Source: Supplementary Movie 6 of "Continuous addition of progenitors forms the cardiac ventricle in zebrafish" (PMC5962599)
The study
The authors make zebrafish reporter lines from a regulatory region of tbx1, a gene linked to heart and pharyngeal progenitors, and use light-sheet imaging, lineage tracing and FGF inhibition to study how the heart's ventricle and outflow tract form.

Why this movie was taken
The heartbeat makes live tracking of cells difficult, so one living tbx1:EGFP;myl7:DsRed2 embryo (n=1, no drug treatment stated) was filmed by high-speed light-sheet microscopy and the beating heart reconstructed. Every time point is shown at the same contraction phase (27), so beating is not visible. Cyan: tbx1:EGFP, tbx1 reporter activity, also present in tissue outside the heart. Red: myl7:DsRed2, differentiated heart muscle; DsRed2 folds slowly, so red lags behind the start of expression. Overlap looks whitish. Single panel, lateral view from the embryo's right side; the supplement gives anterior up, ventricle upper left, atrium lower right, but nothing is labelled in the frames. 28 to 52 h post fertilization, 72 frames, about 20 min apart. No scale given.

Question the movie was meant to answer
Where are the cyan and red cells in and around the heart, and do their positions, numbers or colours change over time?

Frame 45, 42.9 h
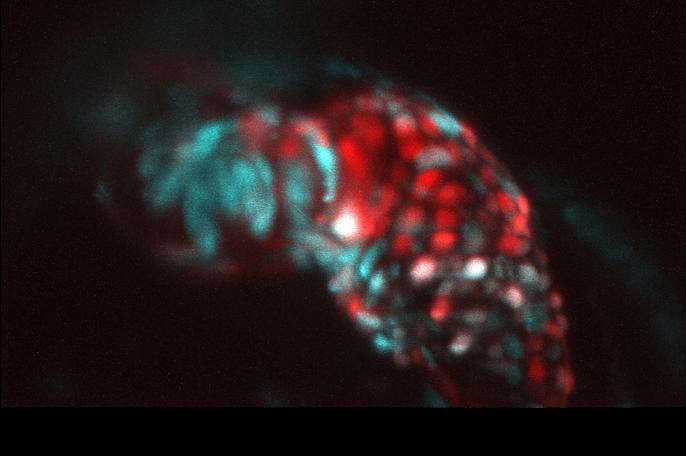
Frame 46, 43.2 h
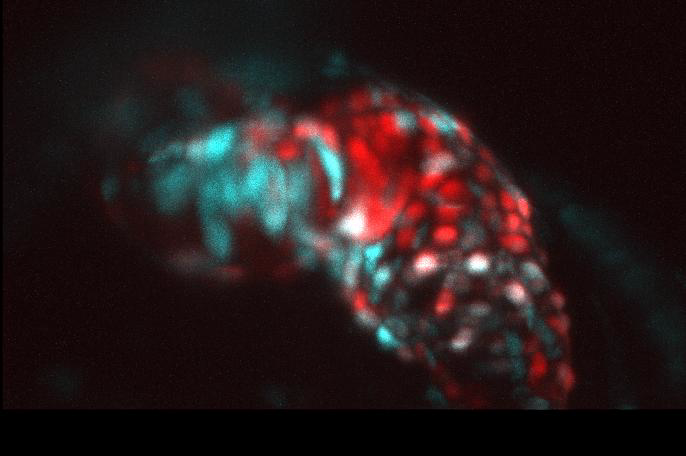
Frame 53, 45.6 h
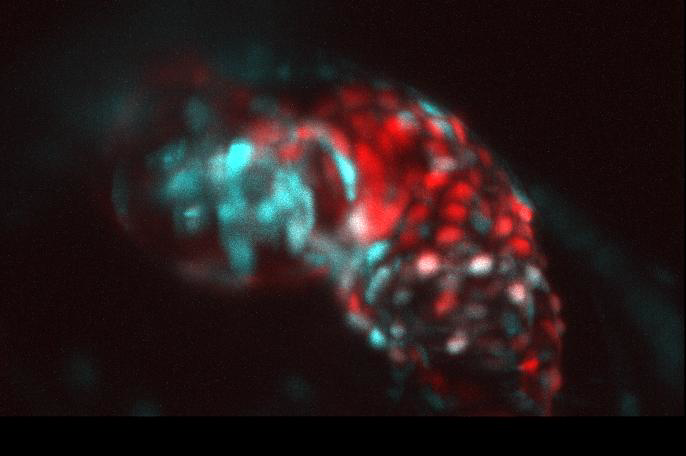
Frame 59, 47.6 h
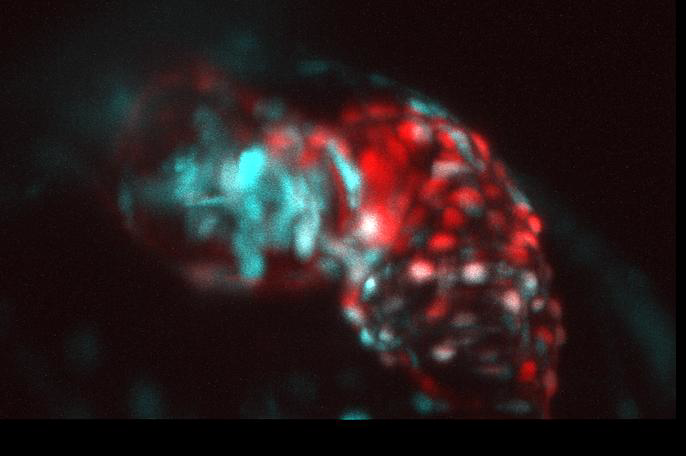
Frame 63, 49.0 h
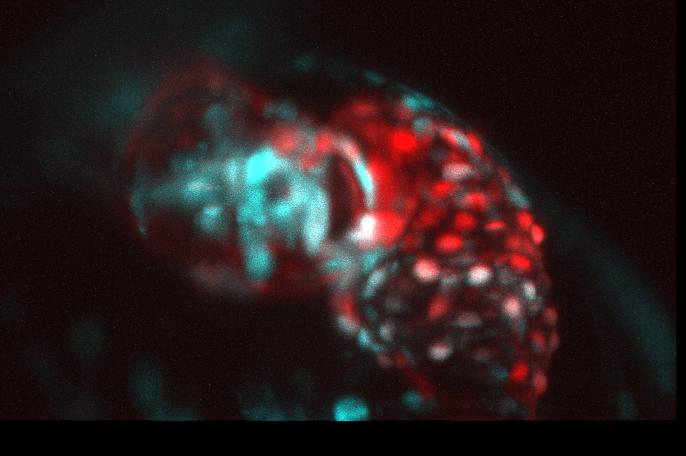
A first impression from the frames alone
Large rounded EGFP-positive cells appear in a region that was imaged and dark at 28–30 h. Seen: from about 42 h faint rounded EGFP spots appear below the heart, and by 50–52 h they are a scattered group of large, partly granular-looking cells without DsRed2. My notes explained them partly by the shifting crop. But at 28–30 h the registered field reached at least as far below the heart and the same area was dark, and from 42 to 46 h the lower limit changes little while the spots become clearer. Inference: cells moved in, a surface moved into the focal plane, or the reporter (or autofluorescence) switched on. Established knowledge: hatching-gland cells lie over the yolk and pericardium at this age, and proepicardial cells arise on the pericardial wall near the heart at about two days. The size and wide scatter favour surface cells over proepicardium.

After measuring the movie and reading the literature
Probable hatching-gland cells drift into heart movie
Large green cells that appear below the beating fish heart from about 41 hours are probably hatching-gland cells, which this reporter line is already known to label, and three of the four cells followed move upward relative to the heart, which fits already-green tissue sliding into the picture.

The identity of these cells cannot be tested here: there is no gland marker, depth stack, scale or non-transgenic control, and the movie shows one embryo. What follows is the best-supported reading.

The heart is registered and shown at one contraction phase. From frames 39-42 rounded EGFP-positive, DsRed2-negative cells come into view at the lower limit, and by frames 66-72 a scattered group lies beyond the atrium. Smoothed green in the lower left field rises from a 99th percentile of about 12 in frames 1-6 to about 60 in frames 66-72. The first reader was right that the crop cannot explain it: the field reached row 455 at 28 h and 431 at 52 h. It was not wholly dark, though; one green spot lay below the atrium in frames 1-2.

Of four cells tracked, three move upward at 3.0-3.7 px per frame after subtracting heart motion; the fourth track failed and shows no net motion. Two of the three keep a roughly constant brightness. The third doubles over frames 42-54 while inside the field, and a few faint spots first show away from the edge. The brightest cell is cut by the edge as it enters. So movement into view is seen for three cells, and some change of focus, or less likely of expression, may add to it.

For identity, the source paper states that tbx1:EGFP marks the hatching gland and labels it on the yolk behind the heart at 36 hpf. Movie 9, a treated embryo, shows EGFP-only rounded, partly granular cells on the pericardial wall below the atrium, 13-17 per view in three views of that one embryo. Movie 5 has EGFP wings over the yolk which I infer to be the same gland. Movie 8 shows no such group, and Movie 7, at 28 hpf, only the early spot: two of four movies. Other papers place granular hatching-gland cells on the pericardial membrane at about two days. Proepicardial clusters lie elsewhere and were seen from 50 hpf.

I put hatching-gland cells brought into view by relative movement at about 78%. Whether the sheet drifts, the cells crawl or the heart moves away is untested. The labelling is in the source paper and the anatomy is known; only the timed entry in this movie was not found in print. Interest is low; the use is a caution against reading these cells as new cardiac or epicardial progenitors.

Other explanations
1. Other EGFP-positive or autofluorescent surface cells (skin, pigment), about 10%. For: the paper reports autofluorescence in skin and blood, in a pigment cell, and in red on top of the pericardium; no non-transgenic control here. Against: rounded, partly granular look like the Movie 9 cells; no red signal.
2. Focus change as the main cause, about 6%. For: A's slow brightening, blurred left cells, spots first seen away from the edge. Against: 3 of 4 tracks show steady upward movement; B enters cut by the edge. A partial focus contribution is not excluded.
3. Reporter switching on in place, about 4%. For: A's doubling. Against: C and B are roughly flat, 2 of 3 usable tracks.
4. Proepicardial or pericardial mesothelial cells, about 2%. Against: the opened paper places clusters at the AV junction and near the venous pole, seen from 50 hpf; these cells are scattered and start about 41 h. No marker tested.
Crop or display scaling alone: rejected.

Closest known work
Nearest: PMC5962599 (source, opened): same reporter, hatching gland EGFP-positive at 36 hpf. What is left as new is only the time and direction of entry of these cells in Movie 6, in one embryo. PMC6763433 (opened): hatching-gland cells deep to the enveloping layer on the pericardial membrane, sections at 48 hpf; same place and age, no tbx1 reporter. PMC5412296 (opened): granular gland cells on the pericardial surface of the yolk at 2 dpf; no time-lapse against the heart in passages read. PMC3098263 (opened): gland cells spread and migrate across the yolk to a mature band; different marker. PMC3123366 (opened): tbx16:GFP strong in hatching gland at 48 hpf; another T-box promoter. PMC4048602 (opened): proepicardial clusters at the AV junction and near the venous pole; differs in place and arrangement.

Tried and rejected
Crop as the cause: rejected. Display gain: rejected, upper-right background stays 6-7. Registration shift: heart motion at most about 10 px. Red bleed-through: none at 4 of 4 tracks. Track E failed and is reported as such. Size comparison inconclusive. My first wording of 'about ten cells' was not counted and 'flat brightness' for all three tracks was too strong for A; both withdrawn. Searches gave no time-lapse of gland position against the heart.

